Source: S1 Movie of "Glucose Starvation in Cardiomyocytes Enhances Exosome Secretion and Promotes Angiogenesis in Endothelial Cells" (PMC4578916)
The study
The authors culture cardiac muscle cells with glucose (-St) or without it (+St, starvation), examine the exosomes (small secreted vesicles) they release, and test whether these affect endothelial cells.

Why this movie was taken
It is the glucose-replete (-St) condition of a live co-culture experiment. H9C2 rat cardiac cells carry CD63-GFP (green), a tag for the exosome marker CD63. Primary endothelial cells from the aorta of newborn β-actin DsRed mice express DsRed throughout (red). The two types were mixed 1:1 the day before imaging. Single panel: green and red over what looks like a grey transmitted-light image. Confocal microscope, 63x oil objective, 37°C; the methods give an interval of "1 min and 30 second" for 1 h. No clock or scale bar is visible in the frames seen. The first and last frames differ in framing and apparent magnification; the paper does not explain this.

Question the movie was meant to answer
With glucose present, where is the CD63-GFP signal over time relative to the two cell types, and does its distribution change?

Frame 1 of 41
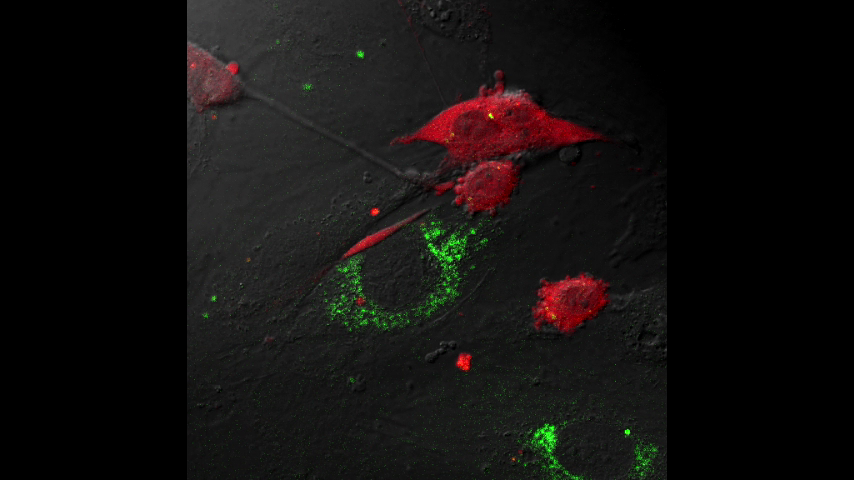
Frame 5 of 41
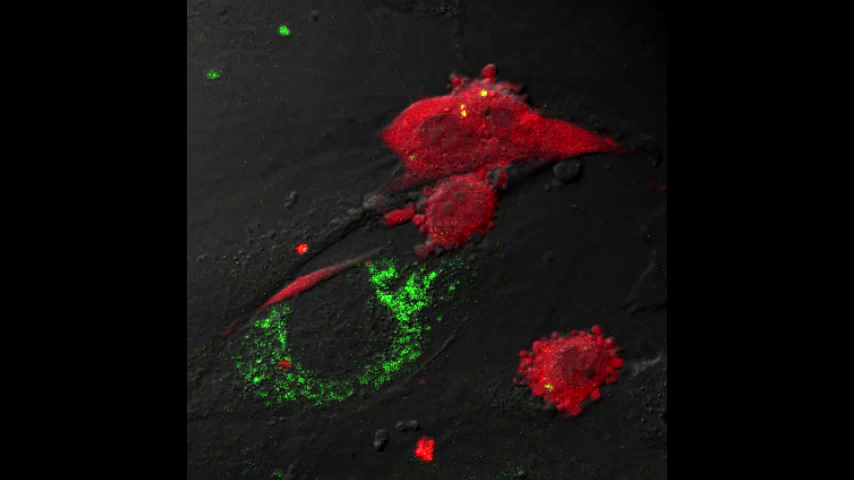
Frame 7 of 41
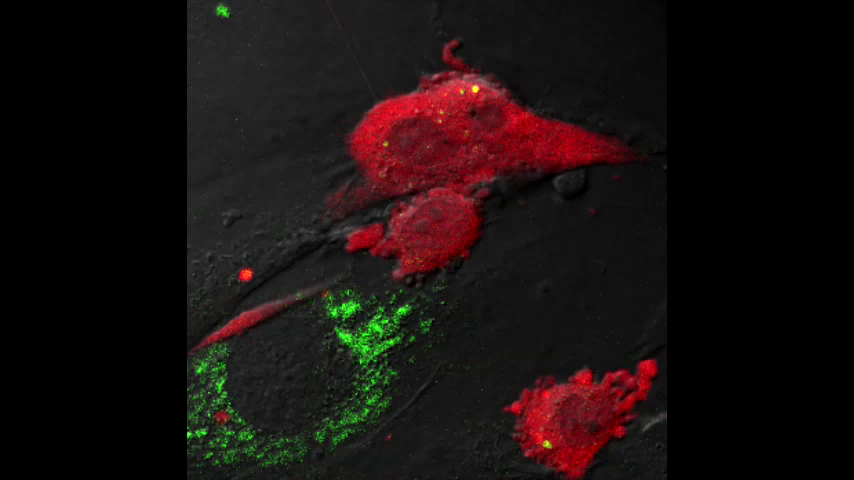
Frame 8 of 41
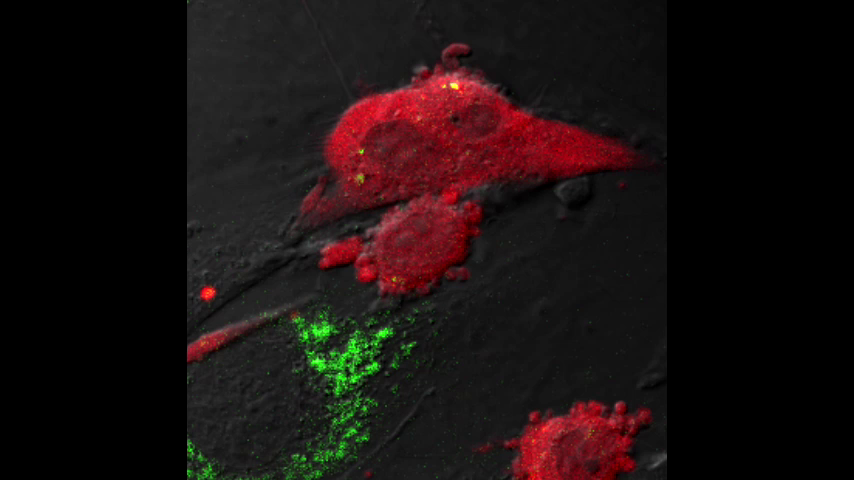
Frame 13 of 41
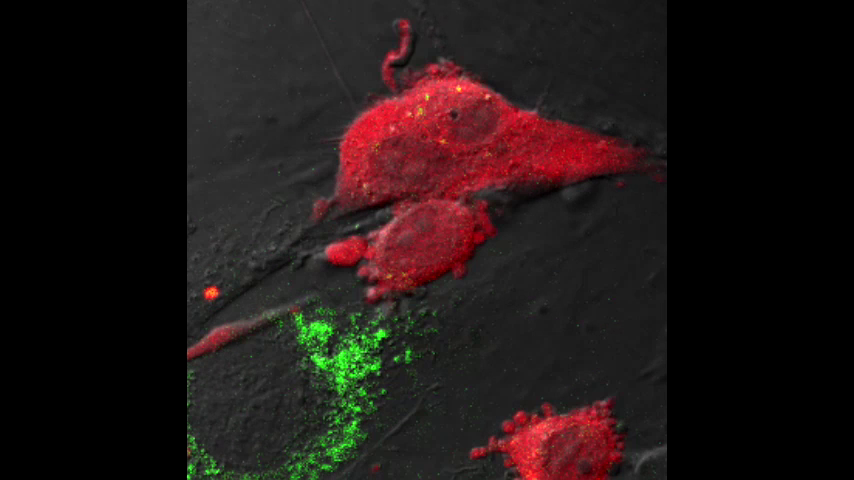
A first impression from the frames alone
Spots in the endothelial cell differ in their ratio of GFP-channel to DsRed signal. Seen: spots beside the blunt-end side of the larger nucleus in about frames 7-11 are dominated by the GFP channel, whereas many near the upper edge combine strong signal in both channels, and separate DsRed-bright puncta appear near them in frame 3. Known: immature DsRed variants can emit green, DsRed can accumulate in lysosomes, and lysosomal autofluorescence spans both channels. Inference: two populations may be mixed, such as real H9C2-derived CD63-GFP and endogenous lysosomal or DsRed-derived signal. Counting both as exosomes would overestimate uptake. Overlap with cytosolic DsRed at different depths could also vary the ratio.

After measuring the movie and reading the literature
Spots counted as exosomes differ in colour
Some green spots inside the red blood-vessel cells also carry extra red signal while others carry almost none, but the colours grade into one another, so the movie cannot show whether a second kind of spot is being counted as delivered exosomes.

The tests that would settle the cause are missing: there are no endothelial cells alone, no untagged cardiac cells, no raw channels, no spectra and no lysosomal marker. What follows is about what is seen.

Green spots inside DsRed endothelial cells are the live evidence for exosome transfer in this paper. In the spread cell 4 of 13 tracked spots carry clear extra red, 6 carry none and 3 lie between; in the second movie the numbers are 3, 2 and 4 of 9. The reader's examples are mostly right. In frame 8 the two spots beside the larger nucleus have green excess 85-86 but red excess only 4-5, while the brightest upper-edge spots in frames 7, 8, 10 and 11 have red excess 44-58. Position is not a rule: two dimmer upper spots lack extra red, and one of the two left tracks has a little.

The extra red is not made by video compression, since pure-green spots pasted into the same cell and re-encoded gain none. It exceeds green leaking into red, judged from the cardiac cells' own spots (0.07 red per green).

Several measurements go against two populations. Ratios form one broad peak in both movies. Red excess rises with brightness and is higher where red is clipped. Brightness, background, clipping and frame explain half the variance here. A difference between spots remains after allowing for these in both movies, with optimistic p values. The second movie's neighbouring pair differs in 15 of 15 frames, but the redder vesicle also sits on brighter red in 14.

Evidence on green-emitting DsRed is mixed. Diffuse DsRed shows no green excess, but red debris shows some green at its reddest pixel in 17 of 28 frames. Separate red-only granules are not established: they exceed dark minima here but not in the second movie.

I favour one family of endosomes or lysosomes holding taken-up CD63-GFP and varying red material; this is inferred. Autofluorescent lysosomes among them cannot be excluded.

The paper does not treat red content. Fig 4B arrows mark such yellow spots as CD63-GFP; S1 and S2 Figs hold no control for it. Lysosomal autofluorescence mistaken for cargo and DsRed-family aggregates confounding transfer assays are published, so this is a caution of a known kind.

Separately, Fig 4B labels both movie fields with the opposite glucose condition to the movie captions. Which is right cannot be told.

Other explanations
1. Two mixed origins, as the reader proposed: CD63-GFP plus endogenous autofluorescent or green-emitting DsRed bodies (about 23%). For: lysosomal autofluorescence spans 488 and 561 nm excitation in mouse microglia; DsRed carries green chromophores; in the red debris, green exceeds blue at the reddest pixel in 17 of 28 frames, median +14.5, so DsRed-rich or dying material may show some green; no endothelial-only control. Against: one-component ratio distribution, though overlap or noise could hide two classes; diffuse DsRed has no green excess (G-B -9 to -14 as R-B rises 82 to 125).
2. Depth, size, display nonlinearity and clipping in a single population (about 25%). For: dR rises with dG; clipped spots have twice the ratio; covariates explain 50% of variance here; in the S2 pair the redder vesicle is also brighter and on brighter red. Against: residual between-track share above the shuffled null in both movies; frame 10 (467,89) has dR 58 at dG 85 while frame 8 left spots have dR 4-5 at dG 85-86, though red background differs (127 v about 102 and 94 for the two).
3. Video colour compression alone (about 2%): pure-green insertions do not gain red.
4. Vesicle movement between channel scans could shift red from green for dim spots; not excluded, and channel order is not stated in the passages read.

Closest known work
Nearest: PMC10624656 (opened): lipofuscin-like lysosomal autofluorescence, seen with 488, 561 and 638 nm lasers, confounds engulfment analysis in microglia. Same inference problem; differs in cell, fixed tissue and having unstained controls. What is left as new is only that variable red content is measurable in this uptake dataset, without showing its cause.
PMC9674635 (opened): mitochondria-targeted DsRed and mCherry form bright aggregates (mCherry ones LysoTracker-positive) and confound transfer assays. Differs in targeting and cargo.
PMC5342341 (opened): tetrameric DsRed mice aggregate DsRed in most organs, with autophagy changes in heart; different line.
PMC1192791 (opened): DsRed variants give perinuclear puncta in mouse ES cells (unpublished observation there).
PMC2678115 (opened): green chromophores in DsRed variants.
PMC13052107 (opened): endothelial EVs reach early endosomes, trans-Golgi, lysosomes.
PMC3931630 (opened): fluorescent-tag artefacts in lysosomes.
PMC7064570, PMC6742670, PMC13171887: search openings only, not opened.

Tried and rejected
Two-class split: not supported by mixture fits in either movie. Compression alone: rejected by insertion. GFP bleed-through alone: H9C2 spots give 0.07. Brightness, background, clipping and frame alone: a residual remains, but these explain up to half. Red debris as a DsRed-only reference: not usable, red is clipped and green is present at the reddest pixel in 17 of 28 frames; my first draft wrongly said green was absent in most frames. Red-only puncta: excess in the main movie but not S2. Left-versus-upper p value kept only as description. Nearest-neighbour tracks can fragment or swap in crowded areas. Frames 1-7 change magnification and were not tracked.

